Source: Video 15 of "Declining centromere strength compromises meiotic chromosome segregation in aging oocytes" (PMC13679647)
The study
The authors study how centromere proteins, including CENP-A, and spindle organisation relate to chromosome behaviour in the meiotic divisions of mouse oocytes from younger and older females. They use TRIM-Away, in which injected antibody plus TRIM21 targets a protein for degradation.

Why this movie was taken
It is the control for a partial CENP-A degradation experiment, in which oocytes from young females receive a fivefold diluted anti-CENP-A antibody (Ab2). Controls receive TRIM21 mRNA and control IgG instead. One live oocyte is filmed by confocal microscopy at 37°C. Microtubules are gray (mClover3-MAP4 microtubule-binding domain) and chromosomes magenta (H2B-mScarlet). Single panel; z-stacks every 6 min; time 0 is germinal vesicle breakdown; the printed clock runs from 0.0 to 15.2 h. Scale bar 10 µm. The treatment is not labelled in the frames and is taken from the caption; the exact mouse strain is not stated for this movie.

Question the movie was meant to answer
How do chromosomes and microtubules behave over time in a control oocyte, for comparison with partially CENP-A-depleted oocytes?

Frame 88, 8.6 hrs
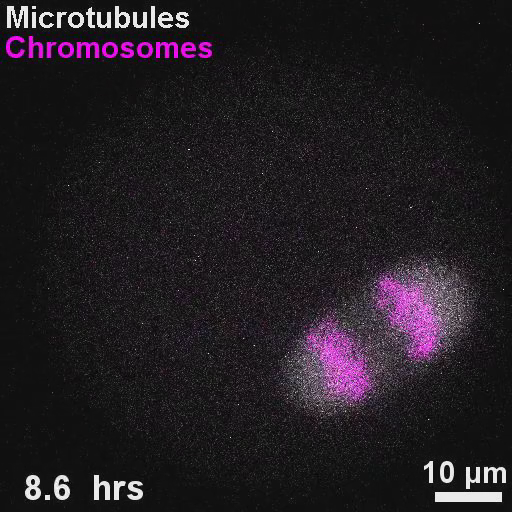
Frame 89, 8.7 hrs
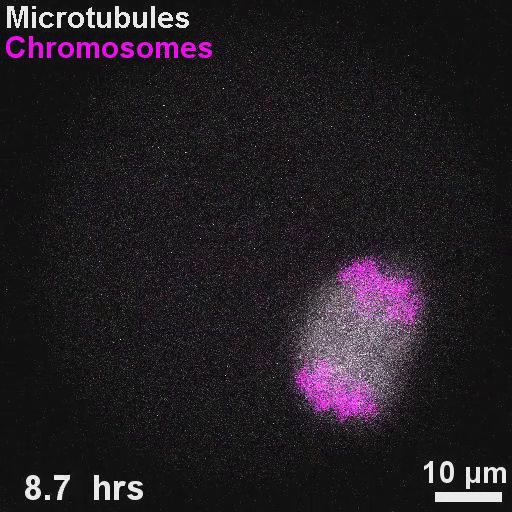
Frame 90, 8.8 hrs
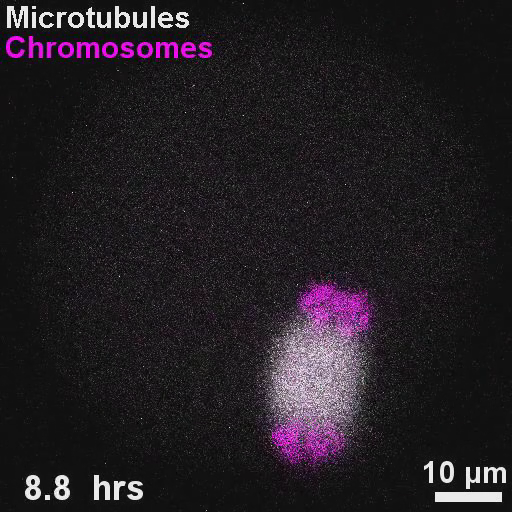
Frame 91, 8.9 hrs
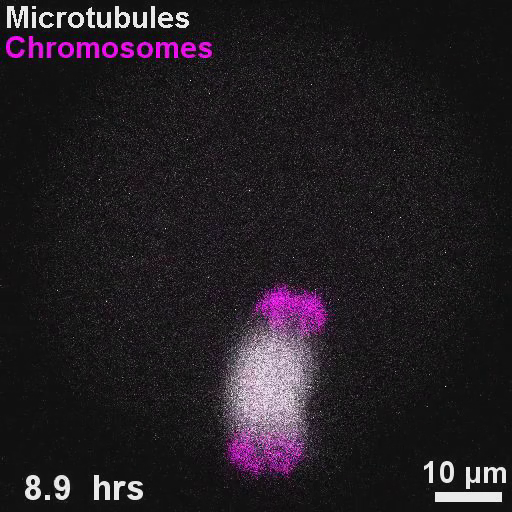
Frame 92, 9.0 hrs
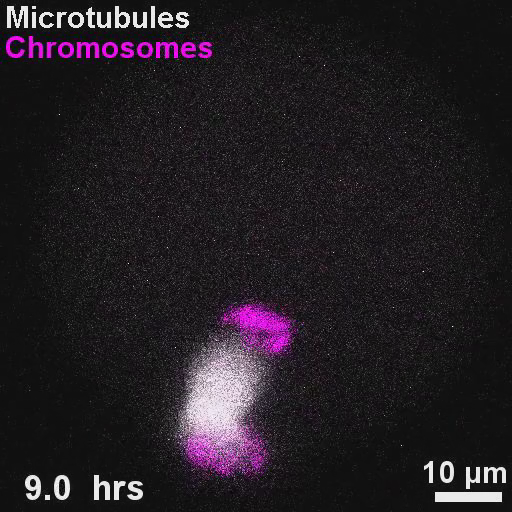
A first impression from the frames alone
Anaphase onset coincides with a fast sideways glide of the spindle that in-plane rolling cannot explain. The spindle nearly holds its place before anaphase, then moves about 5-7 µm per interval from 8.7 to 9.0 h, round a large part of the oocyte's perimeter. Between 8.8 and 9.0 h its long axis keeps almost the same direction while its position around the oocyte changes by roughly 40°. In-plane rolling would turn the axis by the same amount, so it does not fit. Real gliding along the cortex fits, as does rolling about an axis roughly parallel to the spindle. In other mouse oocytes, CDK1 loss triggers actin-driven pushing of the spindle into the cortex, but a long slide along it is less expected. The site of division would then be chosen during anaphase, far from where the spindle first reached the cortex.

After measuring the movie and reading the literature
Spindle races sideways as egg cell divides
Within minutes of the chromosomes separating, the dividing spindle of this control mouse oocyte moves about ten times faster than before, but the flat film cannot show whether it slides along the cell edge or the whole cell rolls, and a similar speed-up is already published.

The test that would separate gliding from rolling, 3D tracking against fixed marks, cannot be run on this flat film, so the cause of the sideways motion stays open.

When homologous chromosomes part in a mouse oocyte, the spindle pushes one end out into a small polar body. The first reader saw this control spindle shoot sideways at that moment and suggested that it glides along the cortex and so sets the division site late.

The burst is real. Before anaphase the spindle moved a median 0.64 µm per 6 min; just after, it moved 3.1, 7.8, 6.8, 6.3 and 2.8 µm in successive intervals. The clock is regular. From 8.8 to 9.0 h its axis stayed at 102-108° while its position went 33° round the cell, and no turn within the image plane fits. It was not still beforehand: over 2.7 h its orientation turned about 100° and its position about 30°.

A burst appears in 4 of 4 microtubule movies measured, including the partly depleted oocyte. Constant-axis sideways motion was seen in 1 of 4.

Gliding is not shown. Rolling in depth also fits, but that fit is under-constrained. The cell outline shifted about 2.5 µm as the burst began (noisy), and in v16 the whole cell is plainly displaced. Far-side cytoplasmic texture lost its match here and in v16. Against rolling, v3 kept its texture while its spindle image moved 5-7 µm, v5 dipped at unrelated times too, and quiet frames here fall nearly as low. Flow could also cause such a loss, and no rotation could be measured.

The late choice of division site is weakened. The chromosomes that enter the polar body travelled to the bottom of the cell and came back, settling at about 46-48°, near the metaphase spindle at about 38°. This is an image-frame measure, so it argues against the claim without refuting it.

The source paper uses the movie for chromosome behaviour and timing; I found no text on spindle travel, and Fig. S5 could not be opened. Wei and colleagues reported an about eightfold acceleration within about 10 min of anaphase onset and an 8-9 µm actin-driven push that forms the protrusion. What is left is a longer lateral path in one oocyte. I judge known acceleration plus cell turning about 50% likely, gliding 25%, and swinging with bending 20%. Raw stacks with zona or cytoplasmic marks would decide.

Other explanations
(a) True gliding along a stationary cortex: about 25%. For: in-plane rolling alone fails; v3 has spindle motion with steady far-side texture. Against: outline shift and texture dip here (both weak); the polar-body set ends near its starting azimuth. Not excluded.
(b) Spindle swinging from lying along the cortex to perpendicular while it elongates and bends: about 20%. For: the axis is oblique at frame 90 and near radial at 92, and non-perpendicular MI spindles are reported. Against: both chromosome sets shift the same way, about 11-12 µm, from frame 90 to 92, so a swing about the spindle centre is not enough.
(c) Stage drift, dropped frames or splicing: about 5%. Against: regular clock, and the outline moves far less than the spindle.
(d) Pure in-plane rolling: excluded as sole cause for frames 90-92.

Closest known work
PMC7341875 (Wei 2020, passages opened), nearest. Same: control mouse oocytes show an about eightfold rise in MI spindle speed within about 10 min of anaphase onset, tracked in 3D. Differs: analysed as migration into the cortex, and only spindles that stayed horizontal in one orientation were included, which would leave out cells like this one.
PMC6168559 (Wei 2018, opened). Same: second, actin-driven migration after anaphase onset, with protrusion; some spindles non-perpendicular. Differs: about 8-9 µm, not about 27 µm of mostly lateral projected path.
PMC3179692 (2011, opened): spindle rotation by cap protrusion and a one-sided furrow; second division, no long slide.
PMC8448345 (2021, not opened; abstract opening only): MII spindle rotation.
Left as new: only the lateral path, seen in 1 oocyte and of untested cause.

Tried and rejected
Cytoplasmic texture as a landmark: matching with rotation and shift and against a long-lag null (null mean 0.114, maximum 0.132). Many quiet frames barely exceed the null and the match also falls after frame 113 with a still cell, so it cannot measure a turn. Far-half version: clear dip in 2 of 4 movies at most, non-specific in v5, absent in v3. Pixel noise is uncorrelated between frames, so repeated stored background is not the cause.
Outline edges by wedge profiles: too noisy.
3D rigid-rotation fit: zero residual but under-constrained, so no test.
Two searches for oocyte rolling or polar-body displacement found nothing relevant.

